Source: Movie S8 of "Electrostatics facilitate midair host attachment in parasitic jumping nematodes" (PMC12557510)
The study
The authors use high-speed filming and physical modelling to ask whether static charge and wind affect how insect-parasitic nematodes reach a host. The worms are infective juveniles of Steinernema carpocapsae, about 400 µm long and 25 µm in diameter. In the main experiments they sit on wet filter paper on a grounded metal stand, below a fruit fly or metal sphere held at 100 to 700 V.

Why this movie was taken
It is a side observation in which the charged body is a water droplet instead of an insect, and a group of nematodes is filmed near it. It is a single greyscale view with no fluorescent marker, label, clock or scale bar. The sign and size of the charge are not given, and the paper does not identify the dark block at the bottom of the frame. The movie is slowed 333.3 times; the main experiments were filmed at 10,000 frames/s, but the rate for this movie is not stated separately.

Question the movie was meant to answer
What effect, if any, does a nearby charged droplet have on a group of nematodes?

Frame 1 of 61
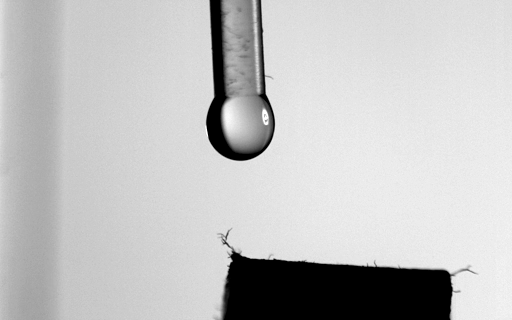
The system is an ambush parasite waiting near a charged body. Infective juveniles of Steinernema carpocapsae are non-feeding, host-seeking larvae that, in other work, stand on their tails (nictation) and can jump by bending into a loop held closed by the surface tension of their water film, then springing open. That film also lets neighbours stick together, and it probably makes a worm conductive enough for charge to move through it. If the worms connect electrically to ground or to a large wet support, a charged object nearby should draw opposite charge into their raised tips and pull on them. Here a hanging water droplet replaces the insect, so the movie asks whether charge alone, without a living host's odour or movement, can move a group.

At this moment the worms are still attached and none is in the air. Several form a branched tuft on the block's corner nearest the droplet, their free ends spread into the gap, while others project from the far corner and a few short ones from the top. Raised, pointed tufts should concentrate the field. One frame cannot show whether the near tuft is nictating by itself or already being pulled upward. The flecks along the droplet's tube may be more worms, but that is a guess.

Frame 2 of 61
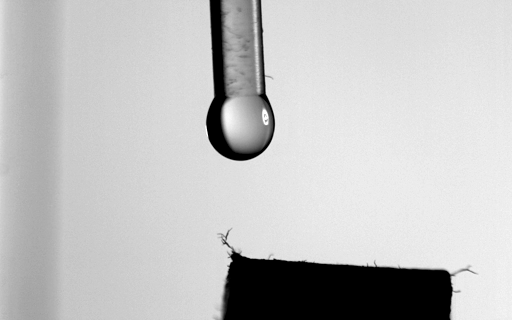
The worms stay attached and hold their posture over this interval: the tuft nearest the droplet keeps the same branches at the same angles, the worms at the far corner have not moved, and none has launched or bent into a jumping loop. The stillness does not show that the electric force is absent. A steady pull too weak to break the water film's grip would leave the worms held in balance between electrical attraction, capillary adhesion and their own stiffness.

The wait is also very short. If this movie was shot at the main experiments' rate, neighbouring frames could be only about 0.1 ms apart, too brief for muscle-driven waving to show. So the pair cannot separate worms standing by their own effort from worms already drawn upward, and it serves mainly as a baseline for any later detachment.

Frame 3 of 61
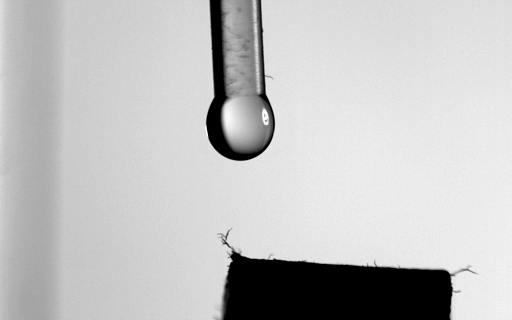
The nematodes are still holding on: the tuft nearest the droplet keeps its forked tips at the same angles, the pair at the far corner has not shifted, and the gap below the droplet holds no airborne worm. The droplet has not moved closer or deformed toward the tuft either, so nothing visible suggests that the pull on the worms is growing.

A second unchanged interval adds a little to the baseline. The attached worms show no visible recoil or vibration, so they have probably not been disturbed by a recent launch or a sudden change in force, and any electrical pull is, for now, matched by adhesion and body stiffness. It still cannot tell us whether the charge is affecting their posture.

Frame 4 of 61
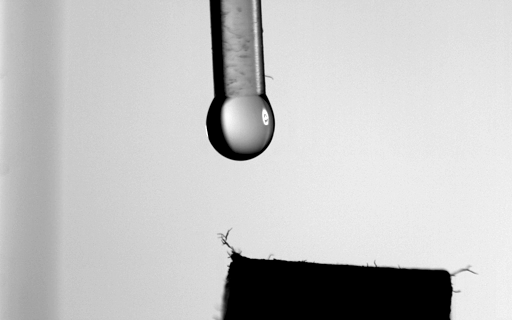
The nematodes are still anchored and did not visibly change: the tuft beneath the droplet keeps its forked tips, the worms on the far corner hold their angle, and no worm has entered the gap or closed into a jumping loop. The droplet also keeps its rounded outline, with no bulge toward the tuft, though its own surface tension would resist a bulge even under a strong pull.

Three unchanged intervals cannot tell a firmly held tuft from one that is slowly yielding. If the frames are about 0.1 ms apart, even a worm freed at the first frame and pulled upward at a net 1 g would have moved less than half a micrometre. The stillness rules out only a very violent pull on a loose worm. Whether the water film is resisting a real electrical pull, or almost none, remains open until something detaches or the droplet's position or charge changes.

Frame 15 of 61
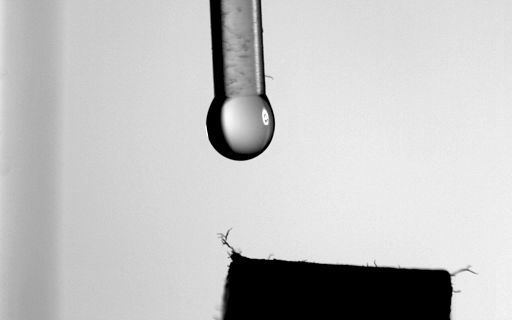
The nematodes remain anchored across this longer stretch. The tuft beneath the droplet keeps its overall forked form, with any shift in its finest tips too small to call a response, and the far-corner worms hold their angle. No worm has closed into a jumping loop or left the block, so neither a muscle-powered jump nor an electrical lift-off has visibly begun.

If the frames are about 0.1 ms apart, these eleven intervals add only about 1.1 ms, still short for ordinary waving. A freed worm pulled upward at a net 1 g would travel only about 6 µm in that time, a small fraction of its 400 µm length. Stillness therefore argues mainly against a pull far exceeding weight and adhesion, while a weaker or slowly building force, balanced by the water film and by body stiffness, remains possible.

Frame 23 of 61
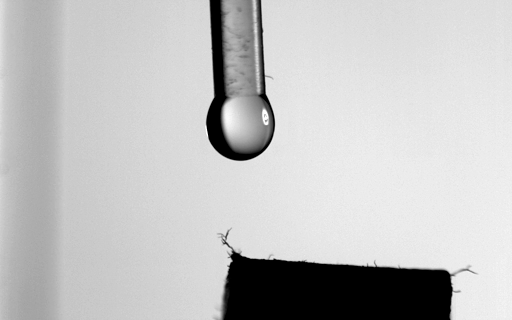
The upper tuft has probably begun to lean, very slightly, up toward the droplet and outward from the block. By this frame its forked end has moved roughly 5–7 µm from its first position, about a quarter of a body width, while the far-corner worms stay where they were to within about a micrometre. The shift is too small to see by eye and close to the limit of the film, but it builds gradually in one direction. No worm has curled into a jumping loop or entered the gap, and the droplet keeps its outline and distance.

The 333.3-fold slowing fits 10,000 frames/s played at 30 frames/s, which supports about 0.1 ms per frame if none were skipped, so the record would span about 2.2 ms. A slow lean with the base fixed would suggest that the worms' joints or bodies are bending under a steady load. Electrical attraction could supply that load, but so could the worms' own muscles, and nothing yet separates the two.

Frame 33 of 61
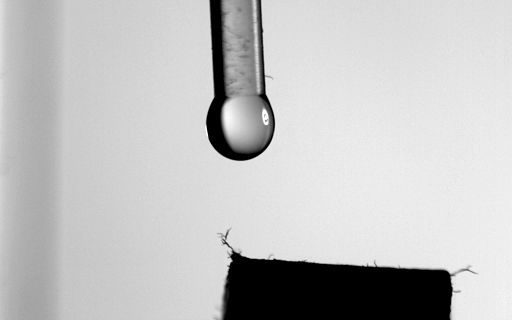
The tuft nearest the droplet is creeping: its forked end has now moved about 12 µm up and 9 µm outward since the start, more than half a body width in all, and more than half of that came in this interval. Its lower stalk and the far-corner worms have moved far less or not at all, so the camera and block have not drifted. The worms are therefore still held at the base by their water film, while the upper joint or the bodies above it slowly give.

At the inferred rate of about 0.1 ms per frame, the record now spans roughly 3.2 ms. A worm free from the start and pulled upward at a net 1 g would have moved about 50 µm, and the tips have gone only about a third of that, which fits a restrained group rather than a free one. An electrical pull is the likely load, though nothing here measures it, and no worm has looped to jump or lifted into the gap.

A thin, curved filament projecting from the droplet's tube has stayed still. It resembles a worm in shape, so it could be one that crossed before filming began, but it could equally be a fibre, and no transfer has been seen here.

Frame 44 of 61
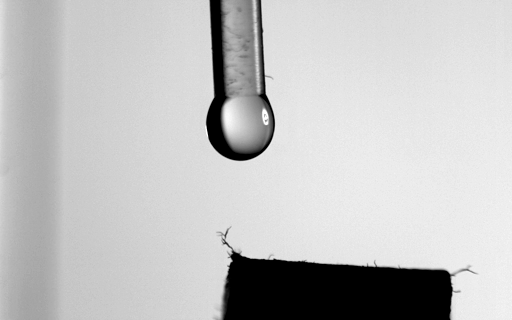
The tuft nearest the droplet is now yielding to an upward pull while its base stays anchored. Its branched upper end has climbed about 35 µm more in this interval and leaned a little further outward, bringing the total to about 50 µm, two body widths. The motion is speeding up: most of the climb came in the second half of the interval. The stalk below, the short worms beside it and the far-corner worms hold their places, so camera drift is excluded.

The gap between the upper cluster and the stalk is widening, which suggests that the water film joining those worms is giving way before the attachment to the block does. The electrical force should be strongest on these raised tips, and it would grow as they near the droplet, so an accelerating creep is what it would produce. At the inferred rate the interval lasts about 1.1 ms, probably too fast for nictation waving, and no worm has formed a jumping loop. A local air current is less likely, since slender worms on the same corner do not stir, but it is not excluded.

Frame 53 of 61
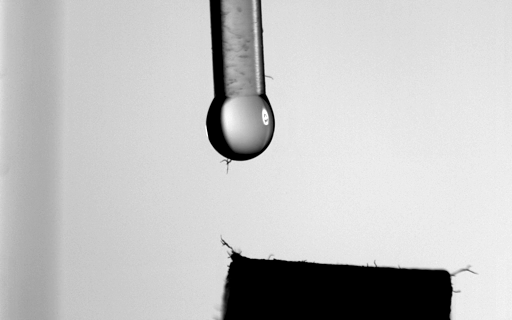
The droplet has pulled a group of joined nematodes off the tuft and captured it. The water film between worms gave way before the grip on the block did: the branched upper cluster, probably about four worms, hangs on by a thin link until about frame 48 and is free at frame 49. It crosses roughly 2 mm, about five body lengths, as one unit, its arms splaying and turning, and at frame 53 it clings to the droplet's lower flank, probably by capillary adhesion.

As the cluster breaks away, the stalk springs back from the droplet by about 15 µm and then settles only part of the way, so it had been under tension. The far-corner worms and the short worms beside the tuft do not stir, which weakens the air-current explanation.

The cluster covers about 0.3, 0.4 and then 0.55 mm in successive steps, so it is being pulled throughout flight, whereas a worm jumping toward an uncharged fly in this study slows after launch. No loop formed. Induced charge carried off at separation is the likely cause. At 0.1 ms per frame the cluster reaches about 5 m/s, faster than the 1.9 m/s reported for jumps of this species (PMC8329732), which would need a pull over a thousand times body weight. That speed depends on the assumed frame rate.

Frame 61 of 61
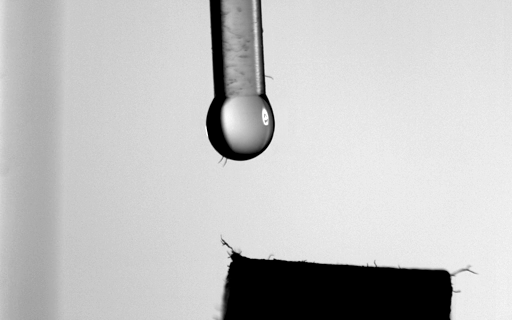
The droplet has now drawn most of the captured cluster into or against its surface. For a few frames after contact the branched knot hangs below the droplet while a trailing worm swings from side to side. The knot is gone by frame 58, leaving two thin ends, probably worm bodies, projecting outward. Electrical attraction probably carried the worms across, but surface tension probably finishes the capture: when their water film merges with the droplet, the film that bound them together is lost and wetting pulls the bodies in. The droplet's dark rim hides where the rest went.

The two ends then move apart, their spacing roughly doubling from about 0.1 to 0.2 mm by the last frame, and less of them shows, so they are probably still being drawn in. Contact with water should replace their induced charge with the droplet's own sign, so mutual repulsion might spread them, but unbending bodies or the spread of their attachment points could do the same. They remain attached, so capillary grip outweighs any such repulsion.

The leftover stalk stays about 10 µm lower than before release and neither it nor the far-corner worms follow, consistent with a weaker pull on shorter or more distant tips, or stronger anchorage. The movie shows group transfer without a live host, although without an uncharged control it cannot alone prove the electrical cause.

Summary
Infective juveniles of *Steinernema carpocapsae* stand in a branched tuft, joined to each other and to the block probably by water films. A charged droplet should draw opposite charge into the raised tips and pull on them against this adhesion. The tuft's upper part creeps up toward the droplet and slightly outward, faintly by the frame 20s (about 5–7 µm), clearly by frame 33 (about 15 µm) and by two body widths at frame 44. The creep steepens until a cluster of probably four worms separates at about frames 48–49, and the stalk left behind springs back. The cluster crosses about 2 mm in a few frames, gaining distance at each step, and is on the droplet by frame 53. By frame 58 most of it has merged with or been hidden by the droplet, leaving two thin ends that spread apart to frame 61. The far-corner worms never move. Distances rest on a 400 µm worm length and are good to perhaps 20–30%. The frame interval of 0.1 ms fits the playback slowing. It implies a flight of about 5 m/s, and a companion film with the same slowing, of a single worm drawn to a rubbed syringe, shows similar steps.

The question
The droplet appears to pull a group of joined nematodes off their support and capture them together, without a jump. The movie answers the question partly. The effect on the group is clear: the tuft is stretched at frame 44, separation and accelerating flight follow at frames 48–52, and frame 61 shows the shortened tuft and the ends on the droplet. No jumping loop was seen, and speeding up in flight argues against a launch by muscle: the study's jumper near an uncharged fly slows, stops and falls, while its straight worm near a charged syringe speeds up as this cluster does. The cause is less certain here. Electrical attraction fits best, but there is no uncharged droplet, known voltage or repeat. A local air current is unlikely, because neighbouring worms do not stir, but is not fully excluded. Living hosts are not tested.

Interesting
First, slow creep turns into sudden release. Stretching may bring the tips into a stronger field while the water film thins, so the pull outruns adhesion. The creep is clear, but the feedback is a guess. Charged objects can also lift ticks partly while they hold on to a grounded plate (PMC7616434), a similar balance of pull and grip. Ramping the voltage on tufts of differing wetness would test it.

Second, the remaining stalk recoils by about 15 µm away from the droplet at frames 48–50 and settles about 10 µm from its old position. This is probably elastic recoil, showing that the stalk was under tension and that the joint between worms was weaker than the hold on the block. The movement is small but far exceeds that of the far-corner worms. Higher magnification, with force estimated from stalk stiffness, would test it.

Third, the worms travel as one unit. *S. carpocapsae* has separate males and females (PMC6686942), so shared transfer might help it establish in a host. The joint transfer is clear, but the benefit is speculative. Comparing infection and mating after grouped and single transfers onto charged insects would test it.

